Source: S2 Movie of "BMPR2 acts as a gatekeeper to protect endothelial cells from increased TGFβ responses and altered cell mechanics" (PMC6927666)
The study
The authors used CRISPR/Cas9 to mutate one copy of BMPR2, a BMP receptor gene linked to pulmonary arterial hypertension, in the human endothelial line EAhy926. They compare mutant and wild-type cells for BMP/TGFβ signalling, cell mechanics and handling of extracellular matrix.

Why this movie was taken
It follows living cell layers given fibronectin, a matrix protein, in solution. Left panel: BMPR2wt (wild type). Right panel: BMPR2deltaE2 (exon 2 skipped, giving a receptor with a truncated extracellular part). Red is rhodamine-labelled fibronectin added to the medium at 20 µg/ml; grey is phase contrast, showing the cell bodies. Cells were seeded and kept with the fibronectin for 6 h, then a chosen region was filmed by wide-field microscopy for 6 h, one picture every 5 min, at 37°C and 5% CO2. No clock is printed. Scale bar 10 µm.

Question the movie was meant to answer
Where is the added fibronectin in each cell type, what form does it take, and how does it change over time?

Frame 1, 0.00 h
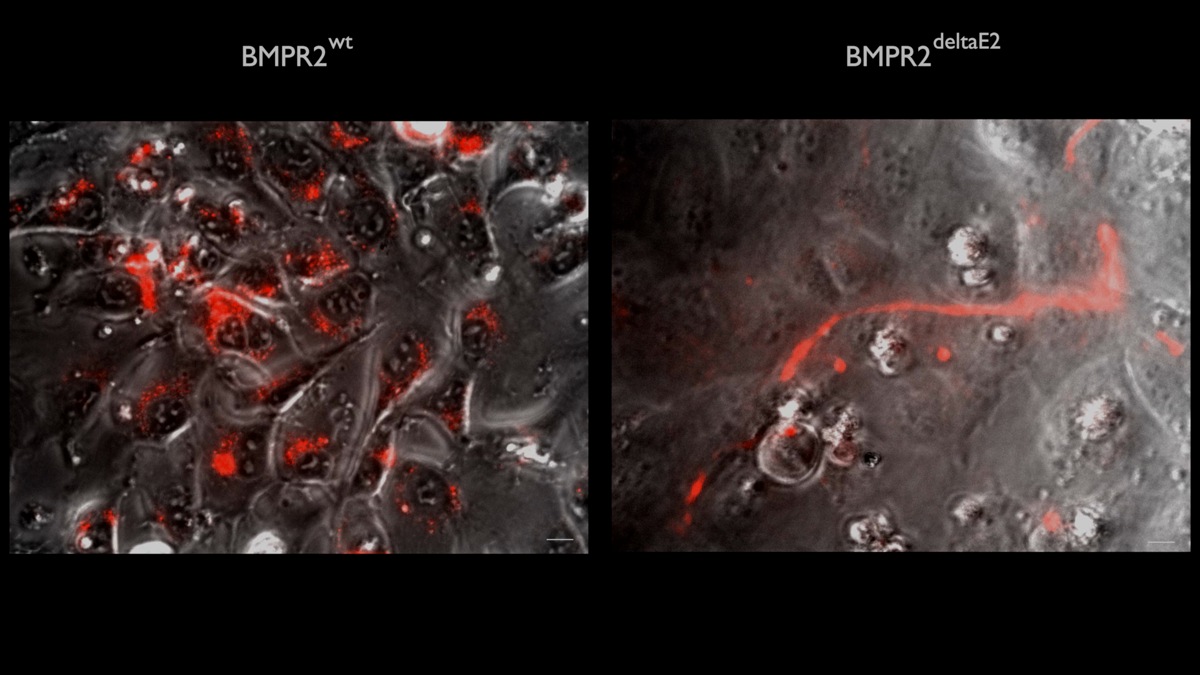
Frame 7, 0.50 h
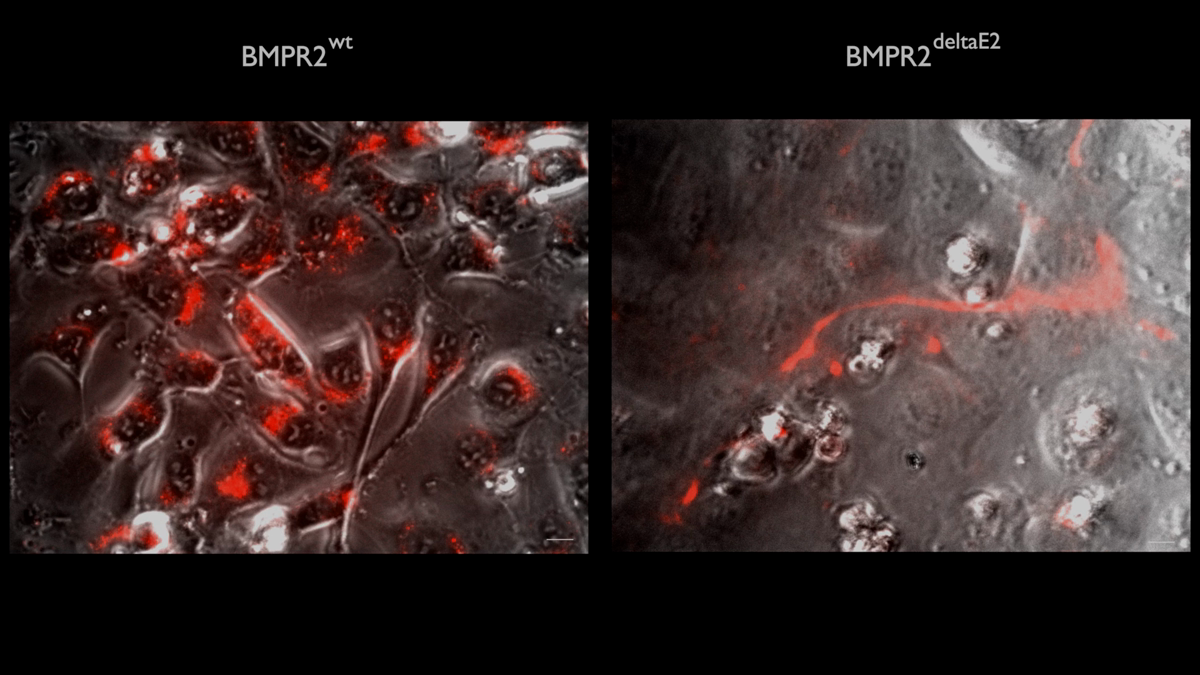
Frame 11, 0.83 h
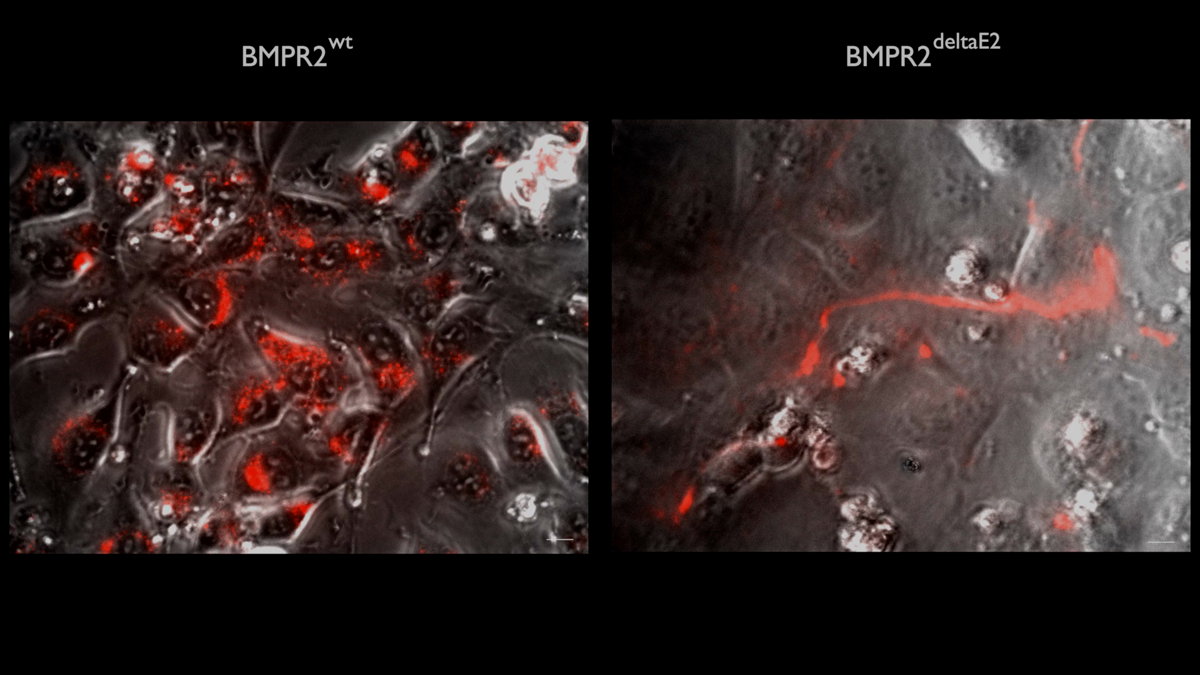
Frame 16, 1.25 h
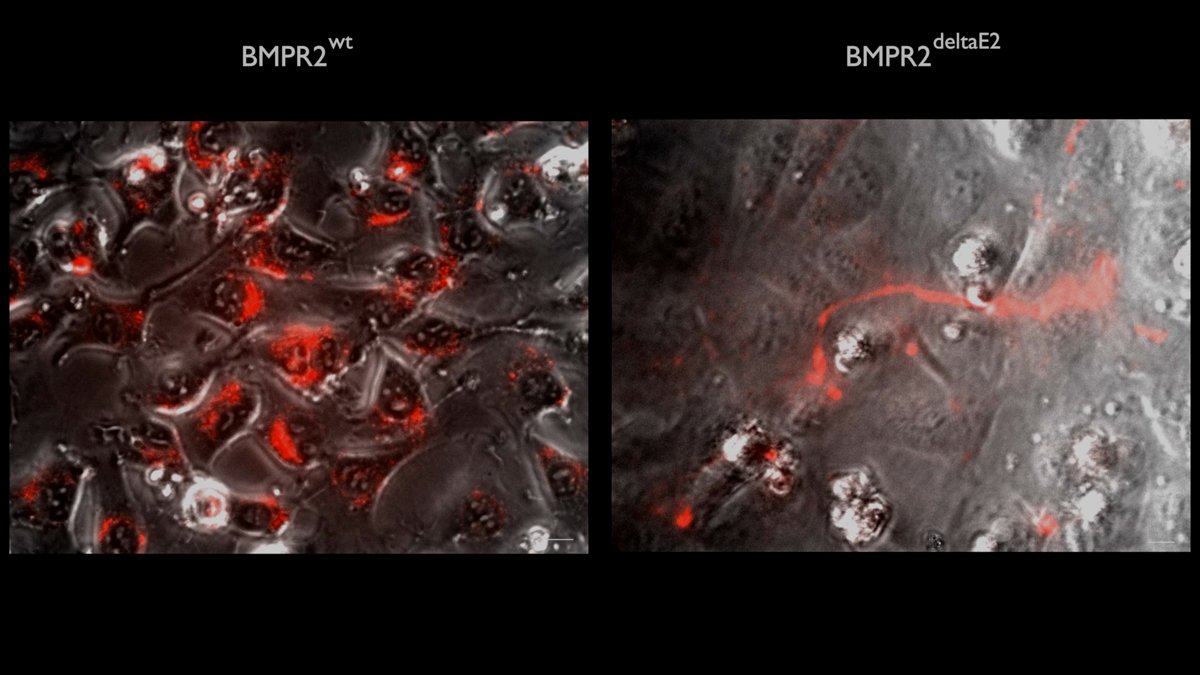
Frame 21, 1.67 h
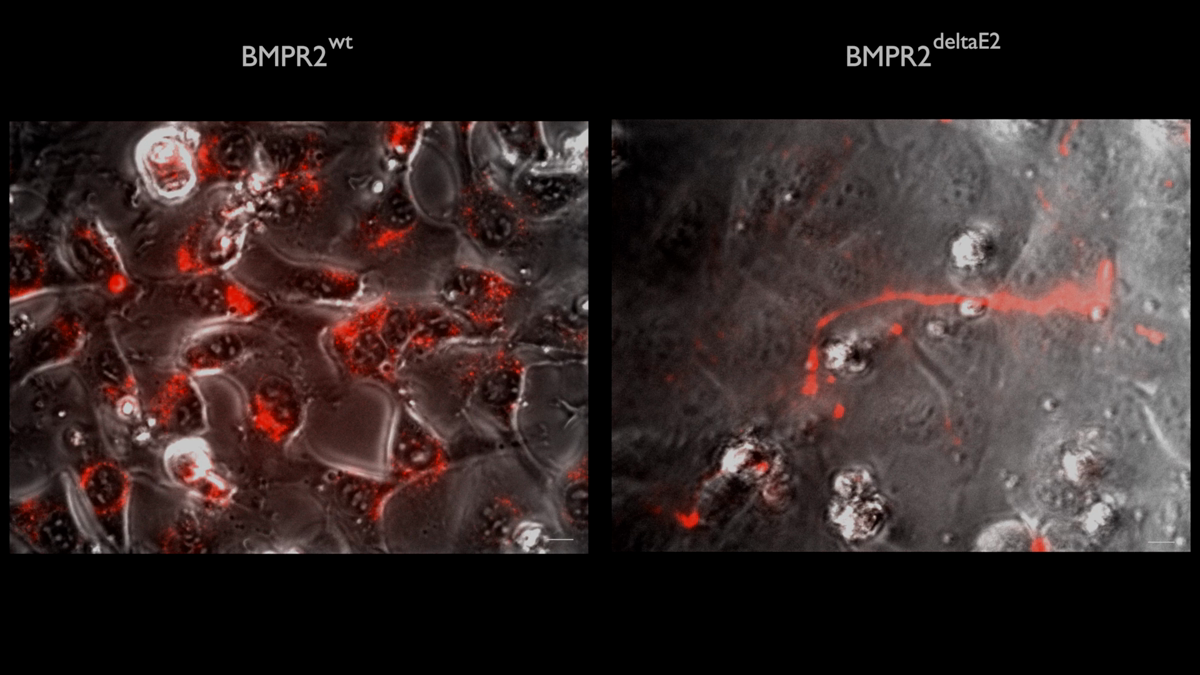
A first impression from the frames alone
The cable's short arm swings slowly in one direction and breaks into beads, so the late 'link' is probably the old arm. Seen: at 0.00 h the short arm leaves the bend angled away from the long arm. By about 1.3-2.0 h it hangs nearly perpendicular to the long arm and already ends in separate spots. From about 3.4 h the beaded row points back under the long arm toward the small deposit. My notes dated the beaded link from about 3.3 h and treated it as a possible new connection, but the earlier spots suggest a pre-existing arm that rotated and fragmented. Inference: cells beneath carry the free end sideways while the bundle thins into beads through tearing, local proteolysis or piecemeal pickup. This would make the mutant matrix an object undergoing breakdown as well as a stable cable. Focus changes and separate deposits passing nearby remain alternatives.

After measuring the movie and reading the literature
The matrix cable's end bead was always separate
At one site in mutant blood-vessel lining cells, a fibronectin cable's short end swings down and partly back, but the row of beads beside it is not the broken end, because its main bead was a separate spot from the first picture and small spots nearby move on their own.

The claim that the arm broke into beads needs three things: beads that start as part of the arm, a lost arm, and a membrane or depth marker. The first two came out against it; the third cannot be tested here. Everything below concerns one cable in one mutant field.

The first reader saw the short arm of a fibronectin cable, on BMPR2deltaE2 endothelial cells, swing in one direction and crumble. The swing is real but reverses. The arm starts about 44° left of straight down, hangs near vertical by about 1.7 h, is still near vertical around 4.5 h, and ends about 28-45° left (noisier mask fit). Its angle with the long cable closes from 139° to about 100° and reopens to about 150-168°. Drift is only a few pixels. What moves the arm was not measured; the cells beneath it are the likely cause.

The bright bead ending the late row, dot A, is already a separate round spot in the first frame, about 20 µm from the arm tip, with only faint haze between. It is followed in 73 of 73 frames. All 12 tracker settings agree, and running time backwards returns to the same dot. In 6 of 72 steps a rival spot was near, two of them while A touched the tip region, so a swap there is unlikely but not excluded. A thick, apparently shorter arm is still present at 6 h.

Three small spots have tracks that can be checked. C moves toward the tip (23 of 23 frames agree both ways, to frame 46). E comes away from it (12 of 12, frames 50-61), and may be C leaving again; after frame 61 its identity is lost. D wanders (21 of 22). A line of beads is thus a passing arrangement. In phase contrast the spots arc around a cell's nuclear region, which suggests, without proving, that they belong to that cell.

Some measurements favour shedding. Arm label relative to the long cable falls from 0.41 to 0.28 before reading 0.34, faint haze links the spots at frames 41-54, and B resolves just after contact. Focus change and a fixed window weaken these.

The paper says wild-type cells take up fibronectin in vesicles while mutants remodel fibrils outside cells. Fig 6A stills already show dots beside mutant fibres, as S7 does for fibrillin. No other movie opened is a time-lapse. Fibrils moved by cells and endothelial turnover by endocytosis are established. What remains new is small: spots can be followed moving beside a cable end at this one site.

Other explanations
Original arm rotated and broke into the beads (first reader): about 7%. Against: the end bead predates the swing; a thick arm remains; C moves the wrong way; the swing reverses. For: arm signal falls at 2.5-3.4 h, and the fitted arm is shorter.
Small pieces pulled from the tip (not dot A): about 25%, compatible with the best explanation. For: B resolves just after contact at frames 13-18; E comes away from the tip. Against: E may simply be C, which arrived from outside the tip.
Focus or display change revealing small spots: about 30% for their sudden appearance; the mutant-panel difference jumps to 26.9 at frames 24-25, one frame after C is first seen. About 5% for A's identity.
Identity swap of A during contact (frames 16-17): about 5%; all 12 settings agree, but a merge could fool them all.
New bridge being assembled: about 5%; contrast is back to about zero in frames 55-73.
Stage drift: excluded at this scale.

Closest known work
Nearest opened: PMC6759523 (opened by passages), osteoblast collagen live imaging; it reviews fibronectin and collagen fibrils being moved, stretched and distorted by neighbouring cells, and cites snapping and recoil of fibronectin fibrils (those originals not opened). Same: fibril displacement in live culture. Differs: cell type, no BMPR2.
PMC5122980 (opened by passages): endothelial fibronectin is continuously turned over by cleavage and integrin-mediated endocytosis of fragments. Same: vesicular and fibrillar fibronectin in endothelial cells. Differs: no BMPR2; no spots followed beside a cable end in the passages read.
PMC6927666 (source, opened): same movie; motion of single spots not discussed in the passages read.
PMC11711618: abstract only.
Left as new: only that, at one site in one BMPR2deltaE2 field, individual fibronectin spots can be followed moving near a cable end.

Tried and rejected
First dot tracker hopped from A to B at frame 17; replaced by a finer spot filter, checked against the montage, then by backward runs and 12 settings. C's first track hopped to A at frame 29; fixed by excluding A. Backward tests then failed for C's last step and for E after frame 61, so my earlier statement that E reaches A is withdrawn. Two-segment arm angles captured by dots (e.g. frames 11-20, 23-25, 61-64) are not used. The row-ridge angle lost the arm at frames 27-34, 65-67 and 72-73; not relied on. Fixed-window arm label cannot separate loss from movement. Bridge contrast is confounded at frames 25-30 by a bead on the line. Wild-type and mutant spot speeds were not compared statistically: one field each.

